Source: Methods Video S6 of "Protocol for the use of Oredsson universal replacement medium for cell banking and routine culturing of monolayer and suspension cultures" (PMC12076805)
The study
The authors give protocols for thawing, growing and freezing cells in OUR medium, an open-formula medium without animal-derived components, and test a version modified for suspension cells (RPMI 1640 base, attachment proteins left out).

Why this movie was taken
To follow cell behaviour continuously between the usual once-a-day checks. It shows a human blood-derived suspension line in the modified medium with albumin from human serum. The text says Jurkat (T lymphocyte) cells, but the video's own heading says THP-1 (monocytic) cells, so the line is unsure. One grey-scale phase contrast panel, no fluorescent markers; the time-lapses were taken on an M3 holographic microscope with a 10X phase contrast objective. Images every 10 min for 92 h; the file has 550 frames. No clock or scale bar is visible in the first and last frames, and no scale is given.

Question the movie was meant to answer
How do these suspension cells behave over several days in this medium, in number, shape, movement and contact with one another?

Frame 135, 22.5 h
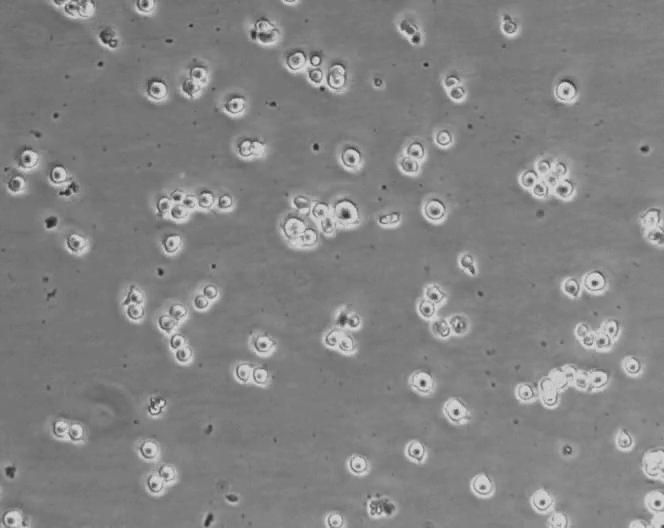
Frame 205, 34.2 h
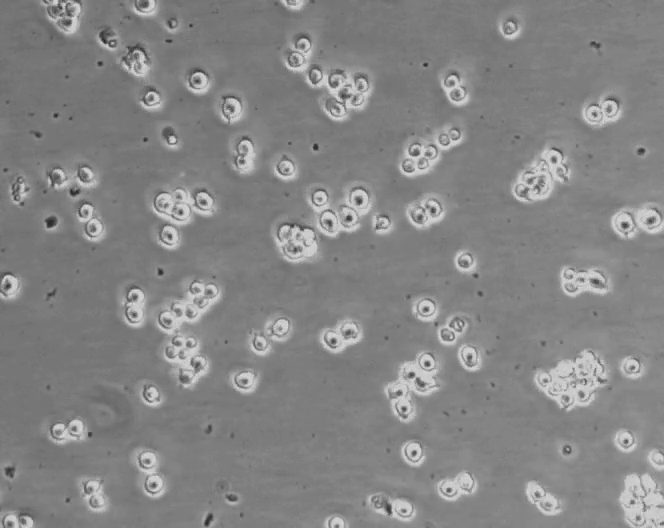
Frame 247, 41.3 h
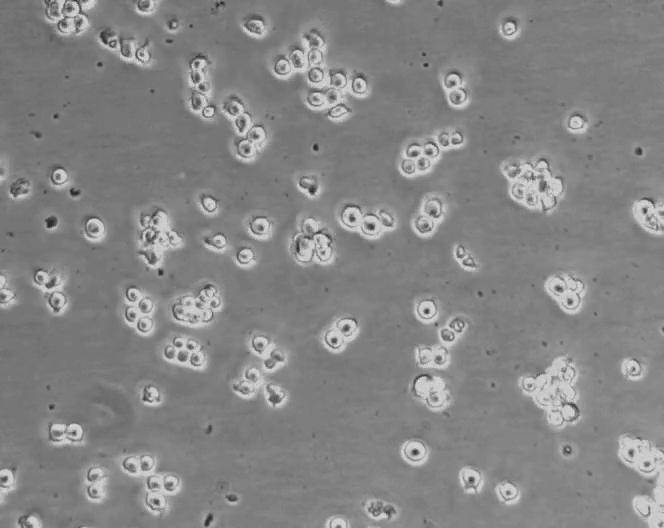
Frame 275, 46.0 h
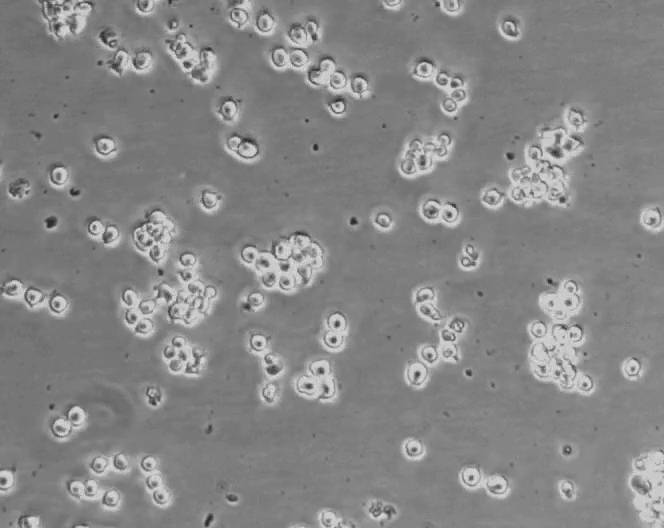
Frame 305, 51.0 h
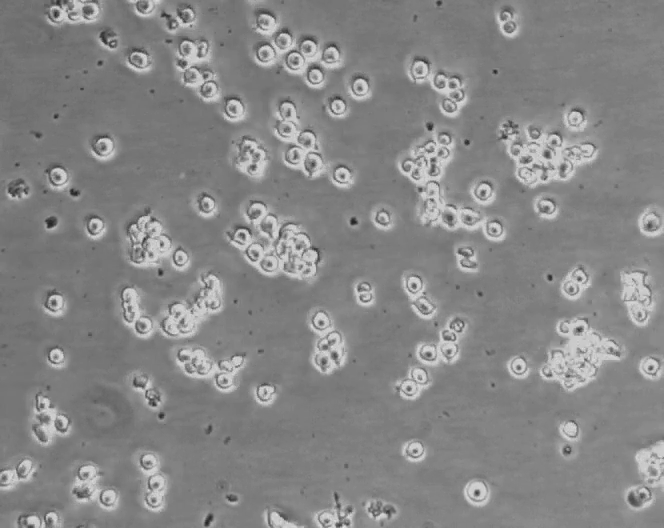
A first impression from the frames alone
A fragmented cell becomes round and haloed again for many hours before finally collapsing. Seen: an intact cell turns granular and lobed by 21.0 to 22.5 h and is still lobed at 23.5 to 26.2 h. It is more compact by 28.9 h, and from about 34 to 42 h it is a single round, haloed body that looks much like a small intact cell. It is dark and shrunken by 44.7 h. The notes treat this as one persistent remnant and do not explain the rounding. Inference: apoptotic-type blebs may have retracted in a temporary recovery, resembling anastasis (recovery after apoptosis starts). Secondary swelling of a dead cell, or a living cell settling on the remains, would also fit.

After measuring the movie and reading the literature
Dead cell partly rounds up, then collapses
One cell that broke into lobes became somewhat rounder and brighter for about nine hours without moving again, then collapsed abruptly; this fits remains of a dead cell swelling or merging and then bursting better than a cell coming back to life, but no death stain was used to test it.

The first reader saw a cell that fell apart, seemed to become a round haloed cell for many hours and then collapsed, and wondered whether it had briefly recovered. No caspase, annexin or dye signal exists in this movie, so whether the object was dead, and when its membrane failed, cannot be tested. What follows concerns one cell: 1 of 6 lobed remnants followed here, or 1 of 3 whose lobing was seen.

A motile haloed cell throws out lobes at frame 120, about 20 h, and becomes a compact remnant. Followed every 10-20 min to frame 279, it is one object; living cells pass close and leave. Repeated frames and field-wide focus or light changes are excluded.

Around frames 195-205 it becomes rounder, larger and brighter. With a local background, area goes from 369 to about 480 pixels (intact 544) and bright pixels from 84 to 117 (intact 160). With a field-wide background the rise, from the earlier window 161-185, is only 87 to 106, so the recovery is modest and depends on method. A notch and dark spots remain at full zoom. The image is nearly frozen (correlation 0.98-0.99), like a dead grape-like remnant and unlike most living single cells (median 0.875), although 2 of 22 living cells were as still. At frame 256 half the bright signal goes within 10 min, most of the rest within two hours, and it does not return.

The exact sequence is not repeated in mmc6. One cell there roughens and darkens, becomes smooth and bright, stays still, fades and then balloons; related, but with a different beginning and end. A second look-alike failed measurement. In the main movie the other five lobed remnants never rounded.

The best explanation, at about 0.75, is that the lobes of a corpse partly merged or swelled while the membrane held, and the membrane then failed: secondary necrosis. A quantitative-phase study states this course: apoptotic bodies fuse in medium, and the post-apoptotic body cracks with a steep fall in mass when no phagocyte removes it (PMC6994697). Turning or re-settling of an unchanged remnant could explain part of the rounding, but not the permanent collapse. Anastasis restores form and migration once stress is removed (PMC5655817); neither is seen here.

The source paper reports growth and doubling times for these lines; text, Figure 2 and the supplement do not mention dying cells. All that is left as new is the timing in one untreated cell. I score it low.

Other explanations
1. Temporary recovery (anastasis), about 0.05. For: brightness and area partly return (0 of 6 remnants regained movement or an intact look). Against: frozen shape and persistent notch. Recovered cells in the literature regain a relatively normal morphology after the stress is washed out and become migratory (PMC5655817). A failed attempt without movement cannot be excluded.
2. A living cell settling on the remains, <0.01: uninterrupted sequence, no merger.
3. Turning, re-settling or local change of height of an unchanged remnant, as sole cause of the rounding, about 0.15. For: a sudden 2-3 px shift and new view at frames 185-187, and a rise of only about 20% in bright pixels with field-wide background. Against: the change at 195-205 is gradual with little shift (2-4 px), and field-wide sharpness is steady. It would not explain the permanent collapse.
4. Movie artefact (repeated or spliced frames, display change), <0.02.

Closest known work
Nearest: PMC6994697 (opened, passages), quantitative-phase time-lapse of cell death, stating that apoptotic bodies fuse in medium and the post-apoptotic body cracks into secondary necrosis with a steep mass fall. Same: the proposed sequence. Differs: true phase mass. Left as new: only the timing (about 9 h rounded, about 23 h lobing to collapse) in one untreated suspension cell.
PMC6288192 (opened, passages): Jurkat and THP-1 apoptosis going on to secondary necrosis; induced death, DIC over 4 h, no late rounding in the passages read.
PMC12401683 (opened, passages): NINJ1 and stability of apoptotic bodies; mechanism only.
PMC9047449 (opened, passages): phase features of apoptosis and necrosis over 2-4 h.
PMC5655817 (opened, passages): anastasis; cells regain form and migrate.
PMC8720079, PMC12697764, PMC5216131 (search results only): secondary necrosis and gasdermin E.

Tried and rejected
Arrival of a second cell (rejected). Repeated or spliced frames (none). Field-wide focus or brightness change (none). Automatic search for immobile bodies: finds the target, so it works on a known case, but much of what it returned in mmc6 is fixed debris; used only to pick examples, so no rate for mmc6. Re-brightening in other main-movie remnants: absent in 383,510 (80 falling to 52-56 bright pixels apart from one window of 149 with a passing cell), 24,190 (27 to 12), 594,268 (55 to 31) and 548,322 (50-65); 508,138 fluctuates (12, 41, 13, 40, 82), with solidity 0.74-0.79 throughout, so not rounded. Lobing was seen for 383,510 and 24,190 (already dark before); the other three appeared as remnants. My first reading that mmc6 cell 261,211 repeats the event is withdrawn. Body at 50,650 in mmc6 arrived as a mobile cell and its segmentation is spoiled by debris; not counted.

